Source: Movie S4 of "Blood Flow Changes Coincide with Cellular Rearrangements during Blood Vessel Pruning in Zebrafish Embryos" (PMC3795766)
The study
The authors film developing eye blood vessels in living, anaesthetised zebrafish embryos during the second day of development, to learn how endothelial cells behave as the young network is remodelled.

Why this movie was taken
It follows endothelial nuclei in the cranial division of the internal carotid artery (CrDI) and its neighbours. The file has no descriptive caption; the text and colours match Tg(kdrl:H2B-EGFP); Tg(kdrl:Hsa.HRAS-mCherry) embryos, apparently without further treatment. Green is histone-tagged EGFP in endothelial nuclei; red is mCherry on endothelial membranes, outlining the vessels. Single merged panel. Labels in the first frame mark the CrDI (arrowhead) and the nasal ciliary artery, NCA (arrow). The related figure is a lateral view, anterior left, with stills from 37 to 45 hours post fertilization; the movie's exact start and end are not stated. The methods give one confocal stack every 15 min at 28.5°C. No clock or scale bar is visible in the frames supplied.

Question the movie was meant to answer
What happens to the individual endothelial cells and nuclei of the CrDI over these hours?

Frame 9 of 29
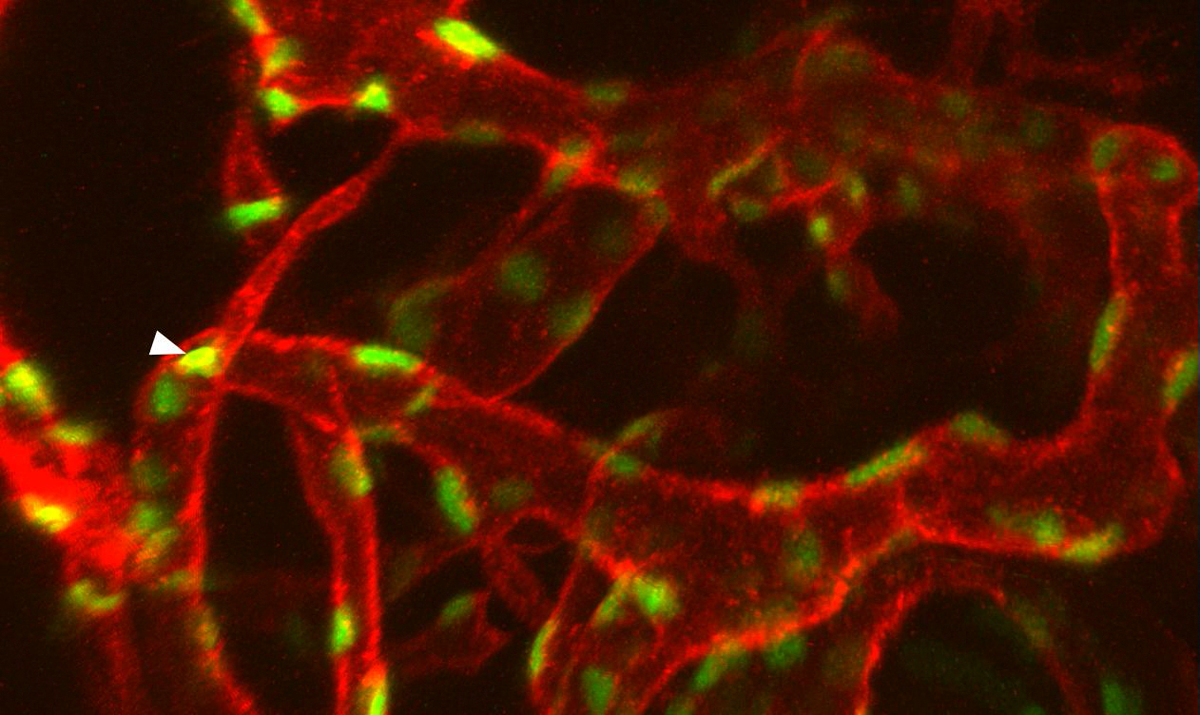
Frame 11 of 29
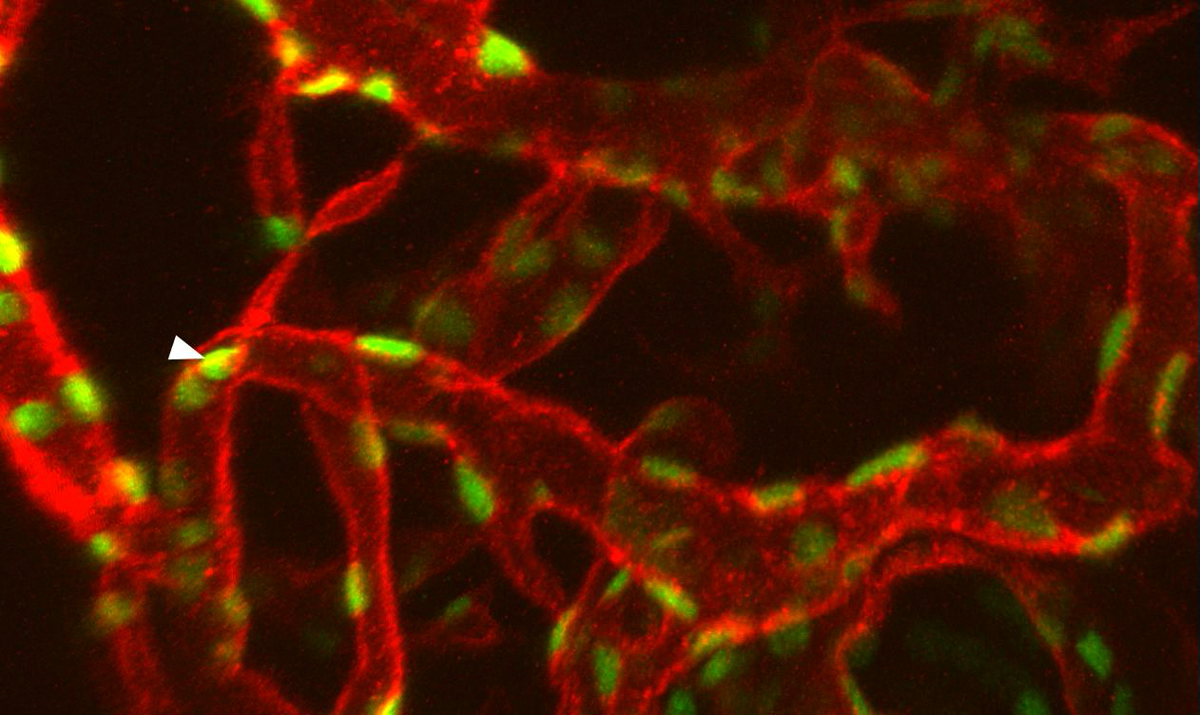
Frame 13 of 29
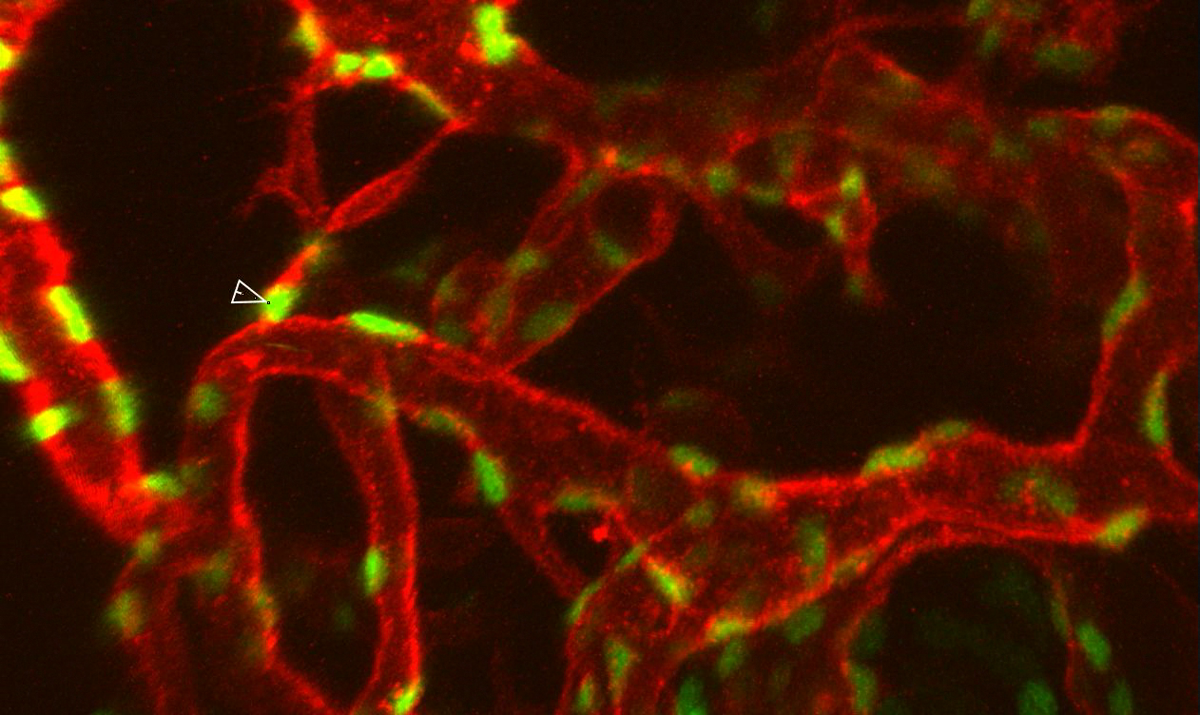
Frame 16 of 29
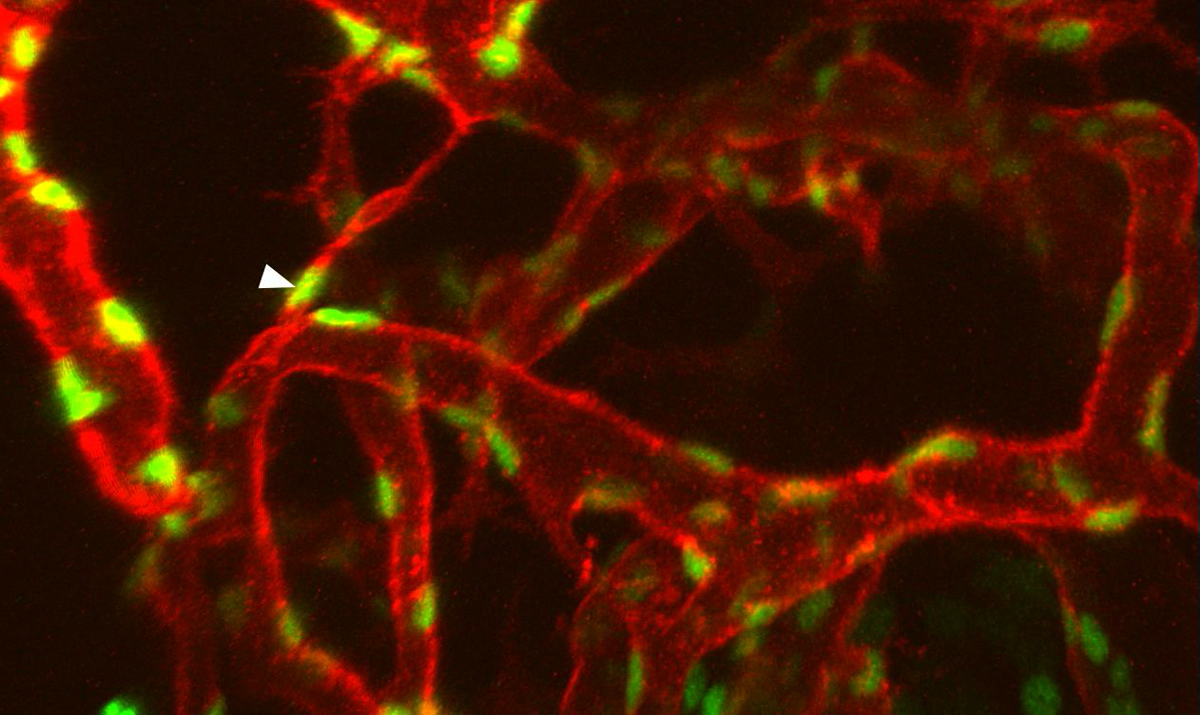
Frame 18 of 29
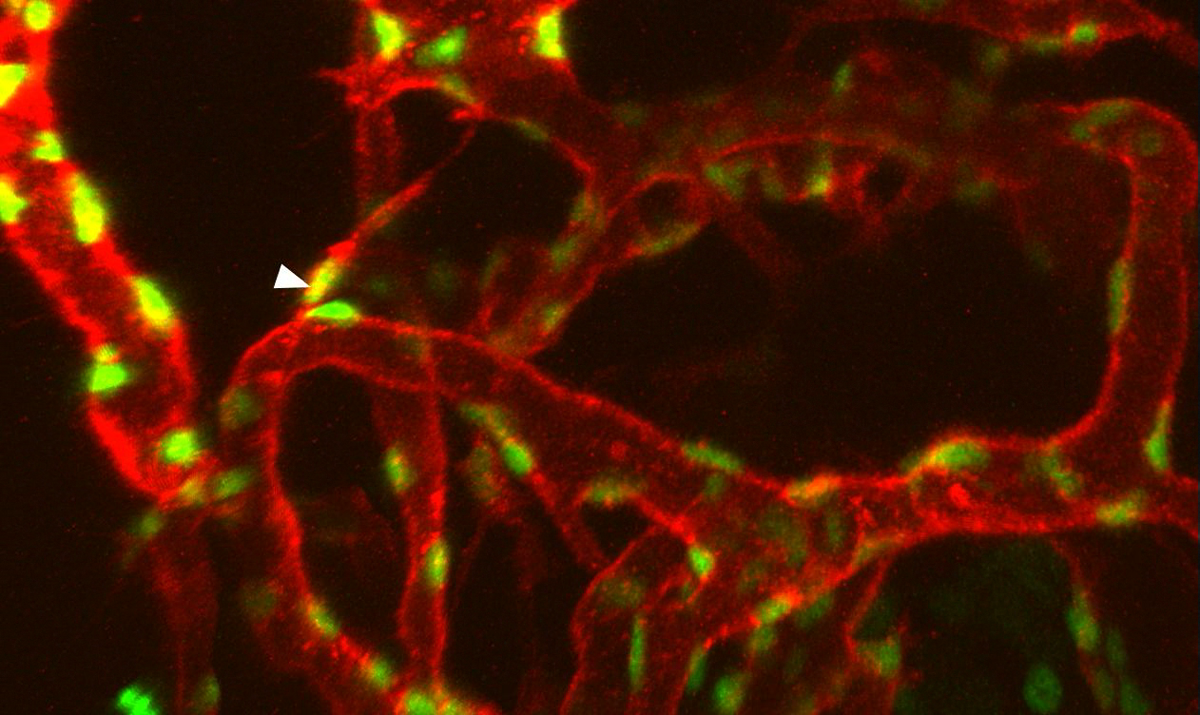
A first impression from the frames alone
A separate bright, shifting membrane body visits the NCA before the CrDI breaks. A compact mCherry-bright body appears below the NCA in frame 13, is larger and displaced toward the CrDI side in frame 14, and lies elsewhere along the ventral branches in frames 15-16. Its moves are not all in the direction of network drift. It resembles the later mobile cargo and precedes the break by about 1.25-2 h. The notes do not mention it. It may be a phagocyte already carrying debris from another endothelial cell, meaning death or membrane shedding elsewhere in the network and phagocyte patrol before CrDI death. A motile labelled blood-lineage cell or several unrelated specks are alternatives.

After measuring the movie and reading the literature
Wandering vessel-red speck before the vessel breaks
In a living fish eye, a bright red body without a green nuclear signal appears in four different places among the vessels one to two hours before the first marked endothelial cell death; the simplest reading is a roaming scavenger cell carrying vessel-derived material, but no scavenger-cell or death marker was used.

Tests this reading needs and lacks: a macrophage reporter, a death marker and the z stacks, none available, and a census of endothelial nuclei before frame 13, not made. So the carrier and the source are unproven.

What is seen: while the cranial division of the carotid (CrDI) thins, a very bright mCherry body with little green appears beneath the nasal ciliary artery in 4 of 4 stated frames, 13 to 16, in this one embryo. It is a dot in a gap between branches, then a larger lobed body about 165 pixels nearer the CrDI, then a long streak back toward the branches, then weak fragments. A round spot in frame 17, over a nucleus, may be the same. Local vessels shift only 3-11 pixels per frame, and the body reverses direction, so drift does not explain it. The four bodies rank between the 99.2 and 100.0 percentiles of 11,427 low-green red maxima, and the body the authors arrow in frame 25 ranks first. Frames 14 and 15 carry the claim: a second test gave small transients in the same region in other frames, so the dots in 13 and 16 alone would be weak. That the four sightings are one body is inferred.

It recurs in 1 of 4 other movies opened. In Movie S1, another unmanipulated embryo, a granular red-only body changes place and shape beside one of two eyes in frames 14-19, before pruning arrowheads appear. Similar hits also occur later, so visits are not tied to one moment. Movie S6 has many such bodies, but its artery was ablated.

The likeliest explanation, about even odds, is an unlabelled macrophage or microglial precursor carrying endothelial membrane. Myeloid precursors move along eye vessels at 30-35 hpf, and microglia eat dying endothelial cells in pruned brain vessels. A motile blood-lineage cell, or separate membrane fragments, remain real rivals. Death elsewhere in the network is a possibility, not a result.

The body precedes CrDI nuclear fragmentation in frame 21 by 1.25-2 hours, which is only timing in one embryo. The S1 visit at about 35-36.5 hpf suggests such visits are ordinary, and pruning was normal after pu.1 knockdown, so a causal role is unlikely.

The paper's passages read and its Figures 1 and 3 do not report the body; Figures 2 and 4 show other experiments and were not opened. What is new is small: a red-only body near eye vessels before visible CrDI death, a likely instance of a familiar clearance behaviour.

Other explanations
1. Motile blood-lineage cell with its own kdrl:mCherry (about 22%): fits movement and shape; against: no H2B-EGFP nucleus (green 13-25), though a dilute signal is not excluded. 2. Several unrelated specks or membrane fragments (about 20%): for: size goes 155, 549, 529, 91 px, 15 min sampling, small transients in the region in other frames; against: f14 and f15 bodies are far larger than those. 3. Labelled cell carried in a lumen (about 5%): against: in dark gaps in f13, f14, f16; z missing. 4. Fixed debris, wall or drift/noise (about 3%): against: displacement and rank. The link to CrDI pruning is temporal only in one embryo; S1 shows a similar visit about 35.25-36.5 hpf (frames 14-19, start 32 hpf), so visits may be ordinary at this age.

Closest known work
Nearest: PMC6031709 (opened, passages): microglia migrate to and engulf apoptotic endothelial cells during brain vessel pruning at 3-3.5 dpf and are dispensable. Same: phagocyte clearance of endothelium; differs: brain, later, phagocyte labelled, arrival after death. PMC8651297 (opened, passages): microglial precursors and peripheral macrophages around the eye, moving on hyaloid vessels at 30-35 hpf. Same: place and stage; differs: no endothelial cargo or CrDI link in passages read. Left as new: only that a red-only body is seen near eye vessels before visible CrDI death. PMC5493593 (opened, no useful match), PMC4406013 (opened, no match), PMC6028026 (abstract opening only).

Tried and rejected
Rejected: drift, fixed wall, random bright pixels. First detector too permissive, not used; a check gave no output and was rerun as; a check ran out of memory and was rerun as a check. Transient test has many false hits, so no body counts per frame are claimed. My earlier draft said the f14 and f15 bodies were the two largest low-green transients; wrong, f25 (626 px) exceeds f14 (619 px). S6 not used as support because ablation makes debris. Frame 18 spot near (617,450) (89.7 percentile) not accepted. No nuclear census was made. Ten-search budget: searches 21-23, 29, 36, 37 found no report of this body in titles/abstracts.

